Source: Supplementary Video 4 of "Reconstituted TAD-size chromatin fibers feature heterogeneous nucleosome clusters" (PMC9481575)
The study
The authors assemble long chromatin fibers in vitro by salt dialysis, from purified DNA and recombinant human histone octamers, and examine single fibers by fluorescence imaging, electron and atomic force microscopy, and magnetic tweezers. No cells are filmed.

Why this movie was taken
It is one of four movies of chromatin on lambda-phage DNA (about 48.5 kbp) confined in nanofluidic channels, comparing two histone octamer to DNA (HO:DNA) ratios, 0.5 and 1.0, and two channel sizes. This one is HO:DNA 1.0, where 1.0 means one octamer per 197 bp, in the wider channel (125 nm in the main text and filename; the supplementary legend says 100 nm). The DNA is stained with YOYO-1, shown in greyscale: brighter means more dye-labelled DNA at that spot. The fiber was driven into the channel by electrophoresis; the channel confines it to a nearly one-dimensional line. Single panel: a dark strip with white plot margins and tick marks. Recorded at 2.5 frames per second; pixel size 0.16 µm; no clock is printed. Scale bar 2 µm.

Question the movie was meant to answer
How is the DNA distributed along a single confined chromatin fiber, and does that distribution change over time?

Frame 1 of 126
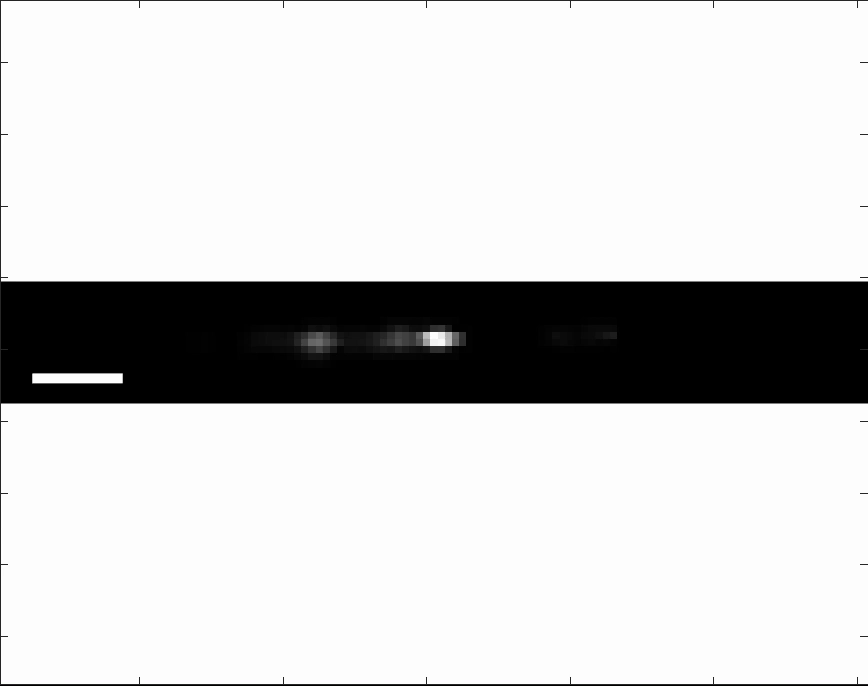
A single chromatin fiber lies in the nanochannel: lambda DNA of about 48.5 kbp, wound onto recombinant histone octamers. At one octamer per 197 bp, the mixture supplies roughly 246 octamers, enough for near-saturation if all bind. Each nucleosome is known to wrap about 147 bp, shortening that stretch severalfold, and neighbouring nucleosomes can stack and pack the fiber further. No motors or remodelling enzymes are present, so any rearrangement must come from thermal motion, nucleosome contacts, relaxation after electrophoretic loading, or dye effects. The channel keeps the order along the fiber readable, so the YOYO-1 profile shows roughly where dye-labelled DNA is concentrated. In cell nuclei, however, intercalators are largely kept out of nucleosomal DNA, and YOYO-1 binding rises as histones are removed (PMC6867626), so the profile may under-report wrapped DNA.

At the start the profile is strongly uneven. The main fiber spans about 5 µm, against roughly 16 µm for the contour of bare lambda DNA. One dense cluster sits near one end, with a weaker one just beside it and another about 2.6 µm away, joined by dim stretches. The clusters could be stacked, compacted nucleosome arrays, folds or loops made during loading, or patches that took up more dye; one frame cannot tell these apart. Beyond the dense end, a faint signal lies across a dark gap; it may be a thin extension of this fiber or a separate fragment.

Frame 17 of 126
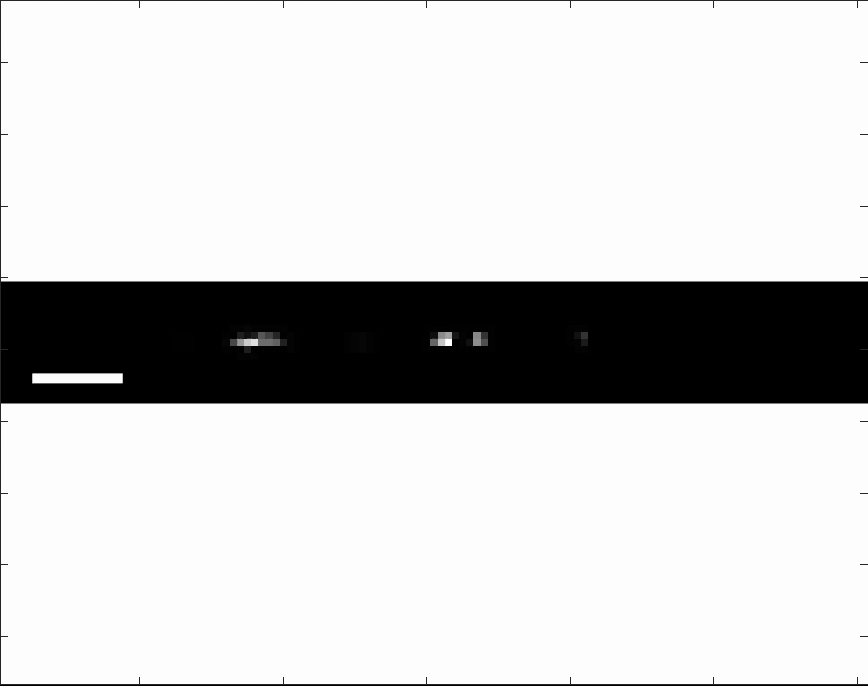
The fiber redistributes its dense DNA over micrometres within 0.4–1 s, repeatedly, over these 6.4 s. Dense patches first lie up to 5 µm along one arm; by 1.2 s a cluster shows about 4 µm to the other side of the starting dense cluster, and at 2.4–2.8 s this far cluster holds nearly all the visible DNA. The starting cluster then leads again, a broad patch 2–5 µm along the arm takes over, and the interval ends with separate clusters spread over about 7.8 µm. The shifts recur in both directions, so they look like fluctuation rather than steady relaxation after loading. Whenever the starting cluster reappears it is within about 0.5 µm of its first position, so one site is already favoured.

Unaided nucleosome sliding is generally far slower, so octamers are unlikely to be moving along the DNA. In short arrays, stacking contacts change within micro- to milliseconds and their larger arrangements within hundreds of milliseconds (PMC5770380), fast enough to let folds open and close here. Thermal stretching of linkers probably adds to this. The far cluster may belong to this fiber or be a separate fragment. Each frame is rescaled to its brightest point, and only about 9.6 µm of channel is displayed, following the signal, so when one side leads, the outer part of the other can be off view.

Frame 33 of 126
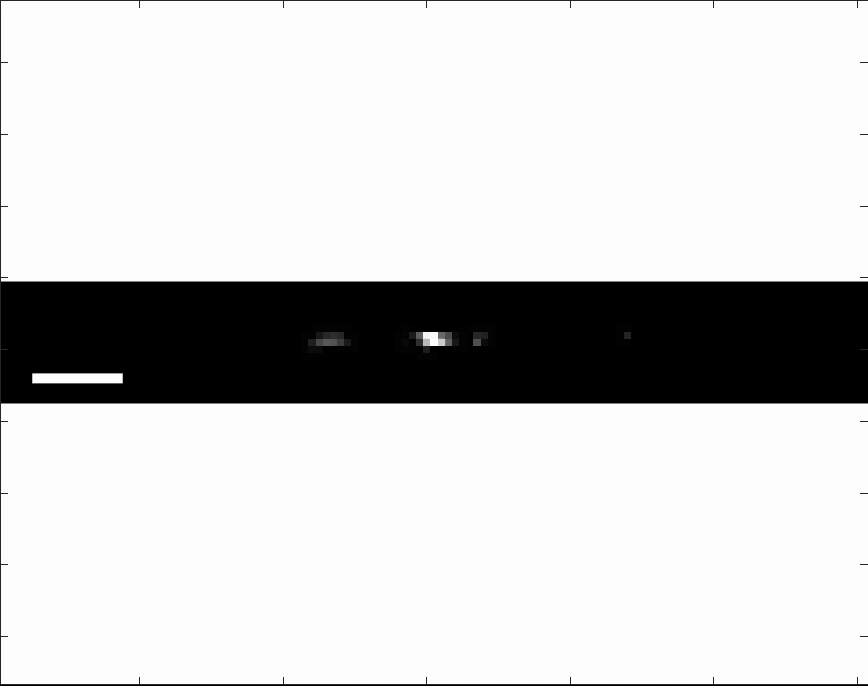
The fiber keeps one compact site nearly fixed while the DNA on either side of it reorganises. The site and a small spot 0.8 µm beyond it reappear at the same places throughout these 6.4 s, although one or both sometimes fade. The far side carries the dominant signal for about 1.5 s, with its peak roughly 4 µm from the site, then weakens. The site is then almost alone for about 1.6 s, under 1 µm long. The arm next returns for 0.4–0.8 s as a stretch reaching about 4 µm from the site, is lost again, and ends as a weak patch 2.5 µm away.

The arm's absence while the far side leads says little, because most of the arm then lies outside the displayed stretch. While the site is alone, though, both flanks are in view, so their DNA must have spread below the display threshold; full collapse of the fiber is not shown. A clump in a freely diffusing fiber should drift, so the fixed position suggests contact with the channel wall or a local constriction, perhaps helped by stable stacking, with tethered arms moving thermally. The small spot is narrower than optical resolution normally allows, so it is probably the tip of a clipped or compressed signal and poor evidence for a second domain.

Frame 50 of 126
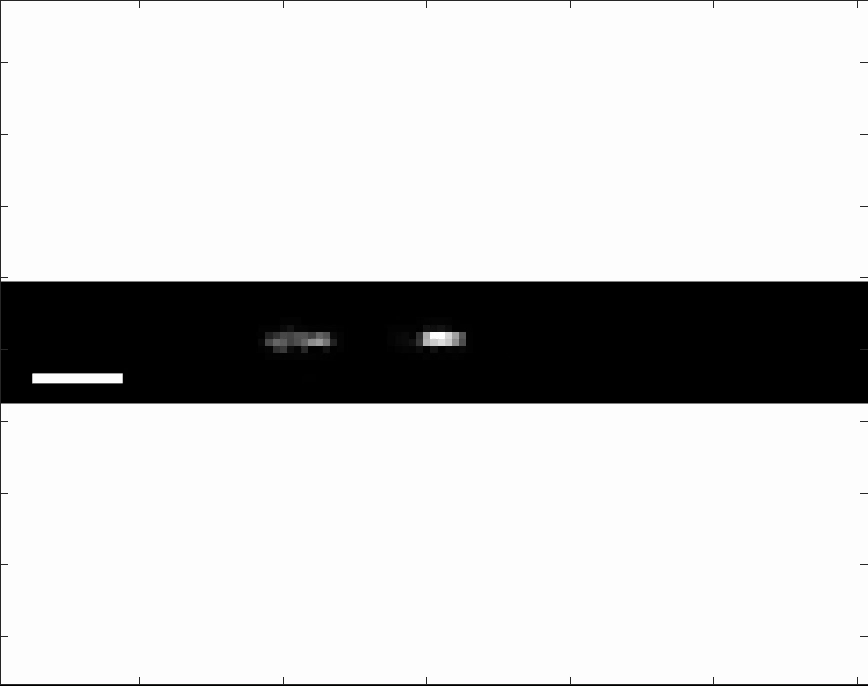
The fiber holds one dense cluster almost in place while its flanks spread out and draw back. The cluster's peak stays within about 0.6 µm. The arm reaches some 6 µm from it as a dispersed string of patches, shortens to about 3 µm roughly a second later, then extends past 5 µm and gathers again. At 17.6 s the brightest DNA instead lies about 4 µm beyond the cluster on the far side, with a weaker speckled patch near 7 µm, and the cluster itself is faint. Within 0.4 s the cluster leads again, and for about 1.2 s it is nearly the only visible DNA before the arm returns as a patch 2–4 µm away.

Thermal stretching of two flexible flanks with weak, reversible nucleosome contacts probably drives this. When the far side leads, the displayed stretch has followed it, so the arm's disappearance then does not show DNA crossing the cluster. When the cluster stands alone, both flanks are in view out to 4 µm or more, and their DNA has become too dilute to display beside it. The persistent cluster could be a stably stacked domain, a knot-like fold, or DNA stuck to the wall. The far signal may be the fiber's second arm or a separate fragment.

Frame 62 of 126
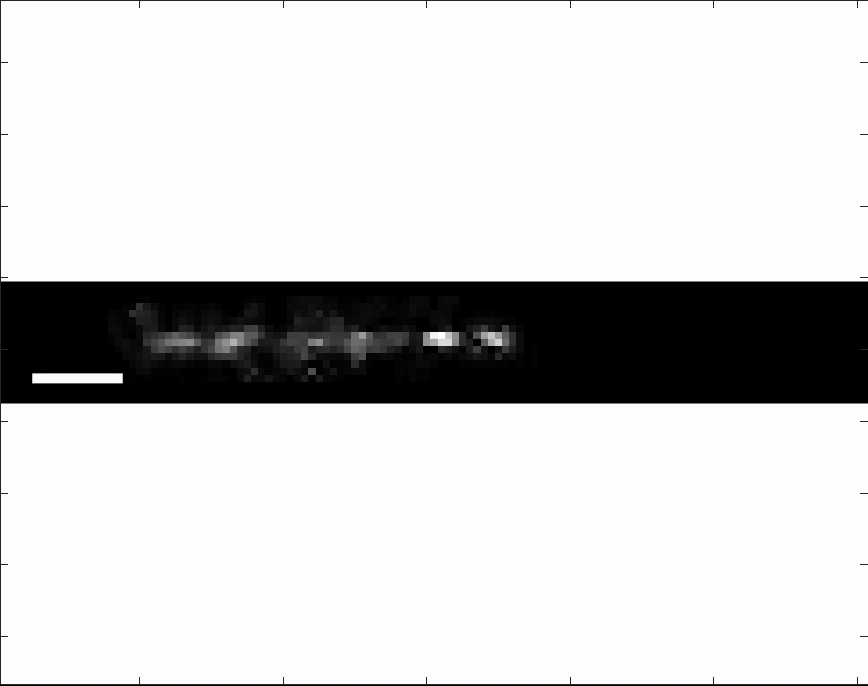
The fiber behaves like two flexible arms on either side of a nearly fixed dense site. Over these 4.8 s the site stays within a few tenths of a micrometre. One arm is first drawn out over about 5 µm, then fades, and 0.4 s later a broad cluster leads 3–4 µm beyond the site on the other side. That cluster soon weakens, leaving the site dominant for about 1.6 s with only faint signal on both flanks. Now a patchy arm reaches about 7 µm while a small cluster lies just 1.1 µm beyond the site.

A local wall contact or constriction best explains the fixed position; stable nucleosome stacking could help keep the site dense. The arms probably stretch and fold thermally, each visible when its DNA is concentrated enough. DNA threading past the site, or a separate fragment diffusing beyond it, remains possible. With the arm so extended, the displayed stretch ends about 2 µm beyond the site, so the earlier far position is out of view and its DNA cannot be judged.

The sideways haze is far wider than the channel, so it probably reflects amplified weak signal, not DNA spreading sideways.

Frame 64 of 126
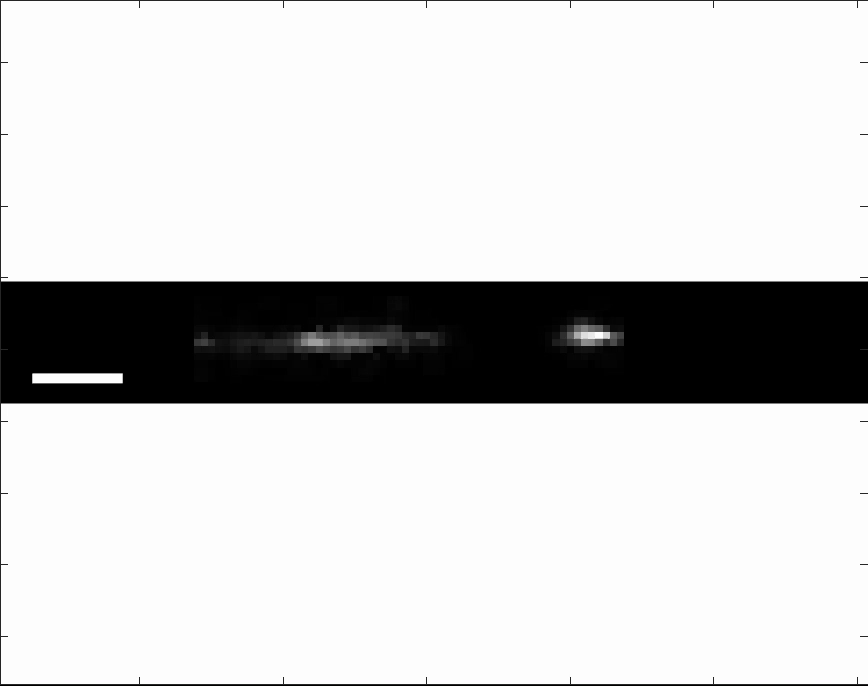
The fiber loses density at the site, so the site is a changeable dense state rather than a permanent knot. Within 0.8 s it first dims to about half the brightest signal and then shows only the faint edge of a broad arm patch about 5.5 µm long, while a compact cluster under 1.5 µm long dominates roughly 3.3 µm beyond it. The site stays inside the displayed stretch throughout, so its dimming relative to its neighbours cannot come from uniform contrast rescaling. A wall contact or constriction could still be there, since it might hold DNA without keeping it dense.

The far cluster's sudden appearance is weaker evidence. The displayed stretch has shifted about 2 µm toward the far side, and 0.4 s earlier this position was out of view, so the cluster may already have been present and need not have travelled from near the site. For the same reason the arm's outermost 1.5 µm is now cut off. The cluster could be a loosely folded second arm, joined by a stretch too thin to display across the gap of about 2.4 µm, or a separate fragment.

The sideways haze stayed unchanged for one frame and then changed at once, so it and part of the patchy arm were probably leftover compression signal.

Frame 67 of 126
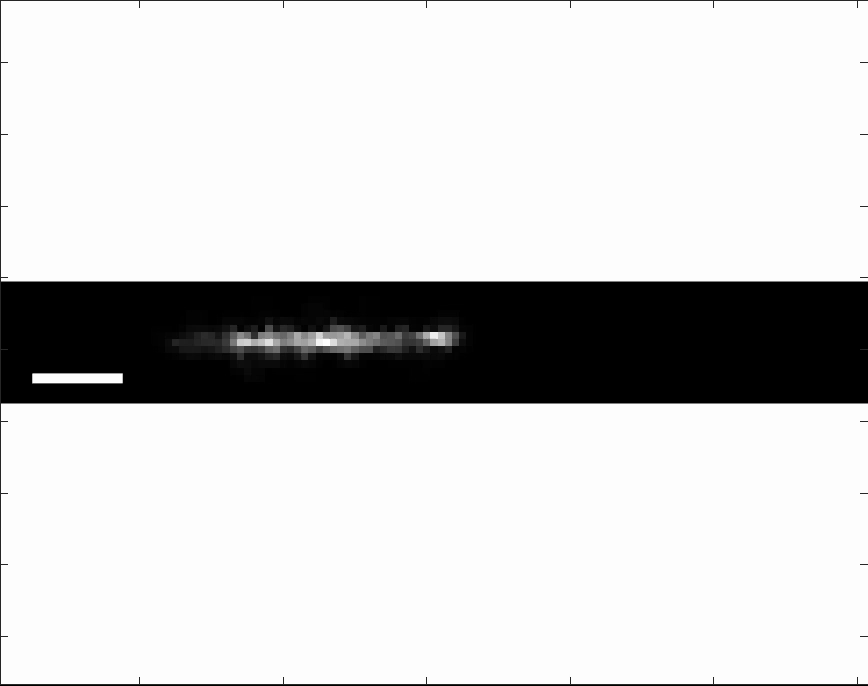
The fiber rebuilds a dense cluster where the lost site had been, at the end of one continuous visible stretch. Over 0.8 s this end cluster brightens relative to the arm's central patch, within about 0.2 µm of the old site, while the centre gives up its lead. The visible fiber now spans about 6.4 µm, with three clusters roughly 1.8 and 2.4 µm apart. They barely move while their brightness evens out, suggesting DNA shifts between loosely folded regions rather than whole domains travelling. Return to the same place is what a weak wall contact or constriction would produce: it could stay put while DNA density around it fluctuates.

The far cluster's disappearance cannot be read as recoil. The displayed stretch first shifts about 1.3 µm toward the arm, cutting the cluster so that only a straight-edged remnant of its near side shows, and then ends before most of its position. It may have persisted unseen, spread out, or moved; its DNA cannot be assumed to have joined the central patch, whose brightening may be only contrast rescaling once the brighter cluster is cut away.

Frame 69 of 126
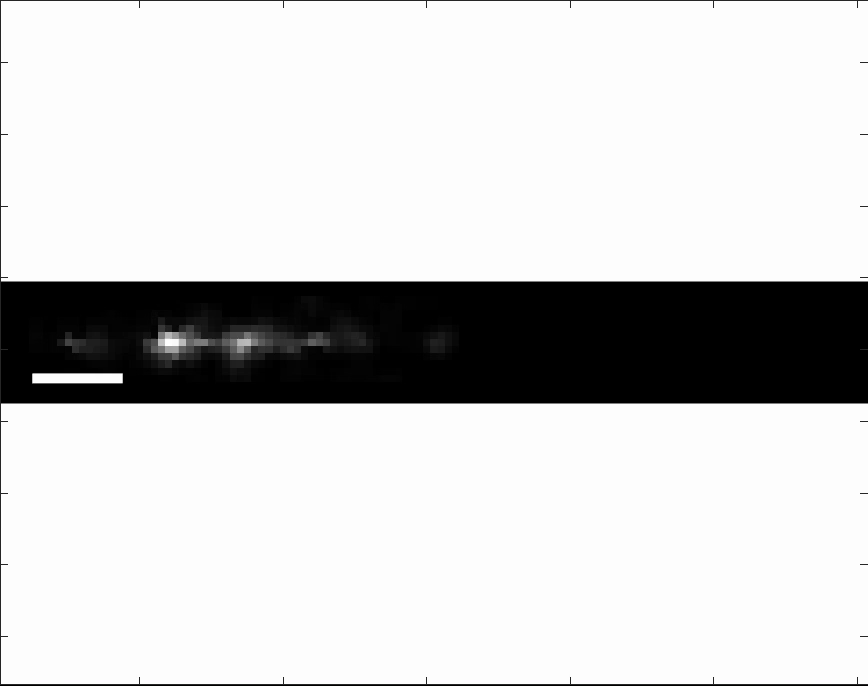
The fiber shifts its visible DNA density away from the rebuilt end cluster, out along the arm. Most of this happens within 0.4 s: the end cluster drops to a faint spot at the same place, while two dense patches about 1.5 µm apart appear farther along the arm. Over the next 0.4 s these patches stay put, the outer one becomes the brighter, and faint DNA shows roughly 2 µm beyond it, giving a visible span of about 8.3 µm.

The two patches have nearly the spacing of the inner clusters seen before, so a stretch of fiber may have moved about 1.8 µm as a unit; local unfolding and refolding would look similar. If the stretch did move, DNA does not shift only between stationary folded regions. Release of a weak hold at the end, followed by thermal relaxation, is one guess. Residual flow or drift is another. The faint spot may be a tethered remnant or leftover compression signal, so it is poor evidence for a hold. The displayed stretch now ends right beside this spot, so it is not necessarily the fiber's end: any DNA beyond it is out of view, and the span is a minimum.

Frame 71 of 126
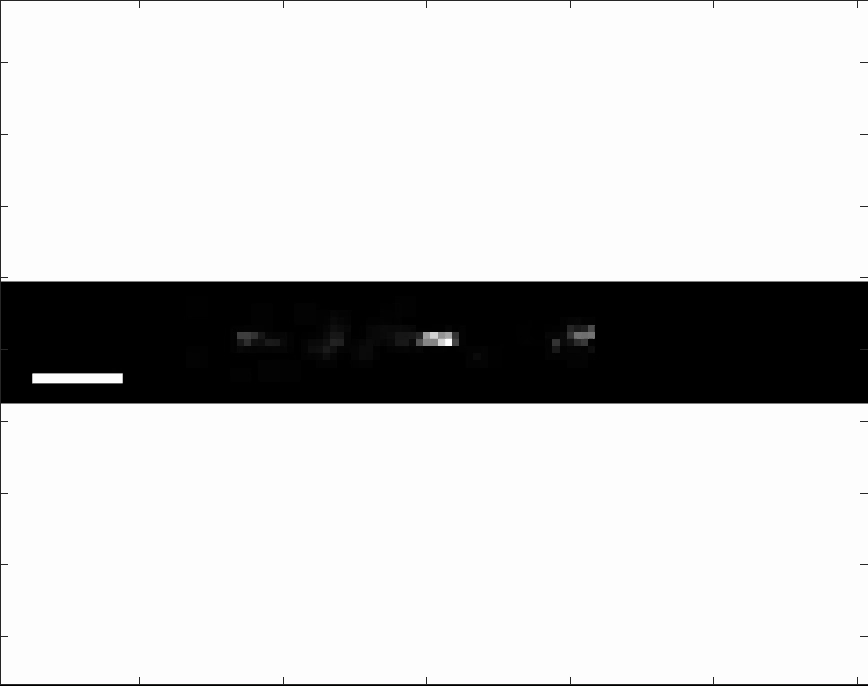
The fiber again concentrates DNA at the old site, and DNA on the site's far side comes back into view. Within 0.4 s the faint spot becomes the brightest cluster, about 6 µm from the persisting outer arm patch, while the inner patch fades. Over the next 0.4 s the site holds its position within about 0.2 µm, the arm is reduced to dim patches about 2.5 and 4.5 µm away, and a small cluster shows about 3.1 µm beyond the site.

The cluster's return to the same place strengthens the case for a local hold, such as a weak wall contact or constriction, and argues against steady drift of the whole fiber. The site's gain over the inner arm happened within view, so it is not a rescaling effect. The side-to-side change is less secure: as the displayed stretch moved toward the far side, it brought in the near part of the far cluster, which it cuts off, and left the outer arm patch at its very edge. The two changes therefore need not mean that DNA passed from one side to the other. The far cluster lies near the 3.3 µm distance seen before, which favours a tethered second arm or a fragment that lingers there.

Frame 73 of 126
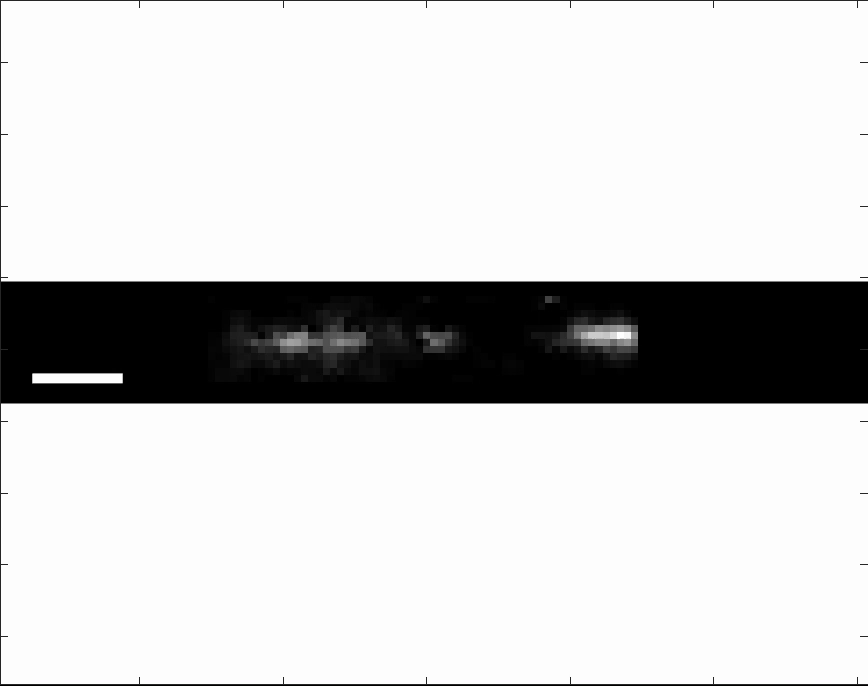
The fiber loses density at the persistent site relative to its long arm, leaving visible DNA on both sides of it. In the first 0.4 s the site stays dominant while the arm regains patches about 2–4 µm away. In the next 0.4 s the site fades without moving and the inner arm patches, near 2 and 3 µm, become brighter than it. Site and arm are both in view throughout, so this reversal is real, and it fits DNA loosening out of a compact state at the site.

The far cluster now appears as the brightest feature, at least 1.5 µm long, with its visible peak about 4 µm from the site. Its apparent dimming, return and outward shift cannot be trusted: the displayed stretch first ended within the cluster and then extended about 1.1 µm farther, and the straight outer edge is still that limit. The cluster may therefore have been dense all along. A tethered second arm that stays folded, or a separate fragment, would fit. DNA slipping past a weak hold is possible, but nothing seen here requires it. The visible span of about 9 µm is close to the most the display allows, so it is a minimum for this fiber, or for fiber plus fragment.

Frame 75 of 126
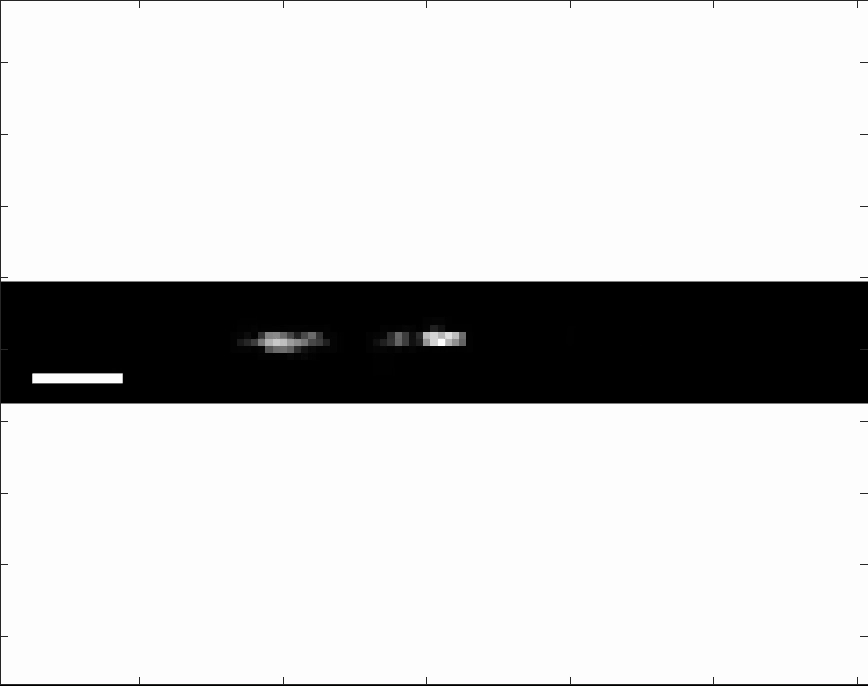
The fiber gathers density back at the persistent site and in a compact part of the long arm. In the first 0.4 s the site brightens in place and a small patch sharpens about 1 µm along the arm, while the far cluster remains dominant. By the next frame the site is brightest and a compact patch about 2 µm long lies some 3.6 µm along the arm, for a visible span of about 5 µm. The arm's loose signal has drawn into this patch or fallen below the display threshold.

The far cluster is no longer seen, but its fate is unknown: the displayed stretch has probably moved back along the arm and now ends before most of the cluster's position. It may have persisted, so its loss is not evidence of recoil, of spreading, or of DNA passing from one side of the site to the other. The patch 1 µm from the site recalls the spot seen 0.8 µm from it early on, but lies on the arm side, so the two are not the same recurring pair. Short-range stacking or folding beside the site is one guess for the new patch.

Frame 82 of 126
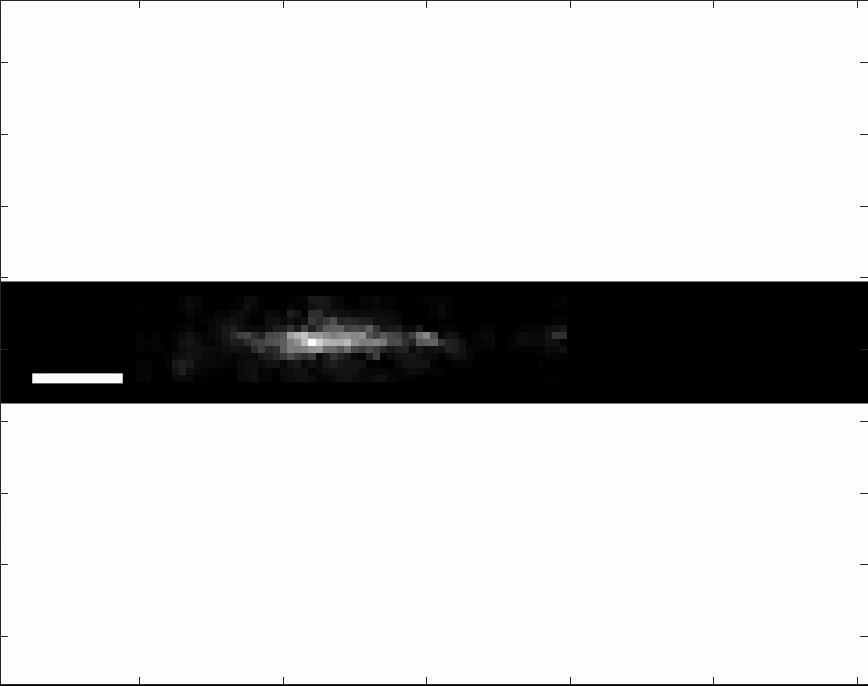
The fiber carries density in along the long arm toward the persistent site, concentrates it there, and then spreads it along the arm again. Over 0.8 s the arm's peak moves from about 3.6 to 2.8 µm from the site and becomes dominant. The site then regains the lead beside a cluster 0.9 µm away. Soon after, the arm almost vanishes while a cluster shows about 3.6–4 µm beyond the site, and within another 0.4 s the arm is brightest again. It now forms a continuous stretch about 4 µm long, with the site reduced to a small spot.

The switching between site and arm happens within view, so thermal folding toward the site and reopening along the arm is a fair reading. The far cluster's final loss is not: the displayed stretch moved back as the arm refilled and now ends just before the cluster's position, leaving a straight-edged remnant. Independent folding of two arms is therefore enough, and exchange past the site is not shown. The arm's peak recurs 2.8 µm from the site, so a second weak wall contact or preferred fold is possible there. The sideways haze is probably amplified noise with some compression carry-over.

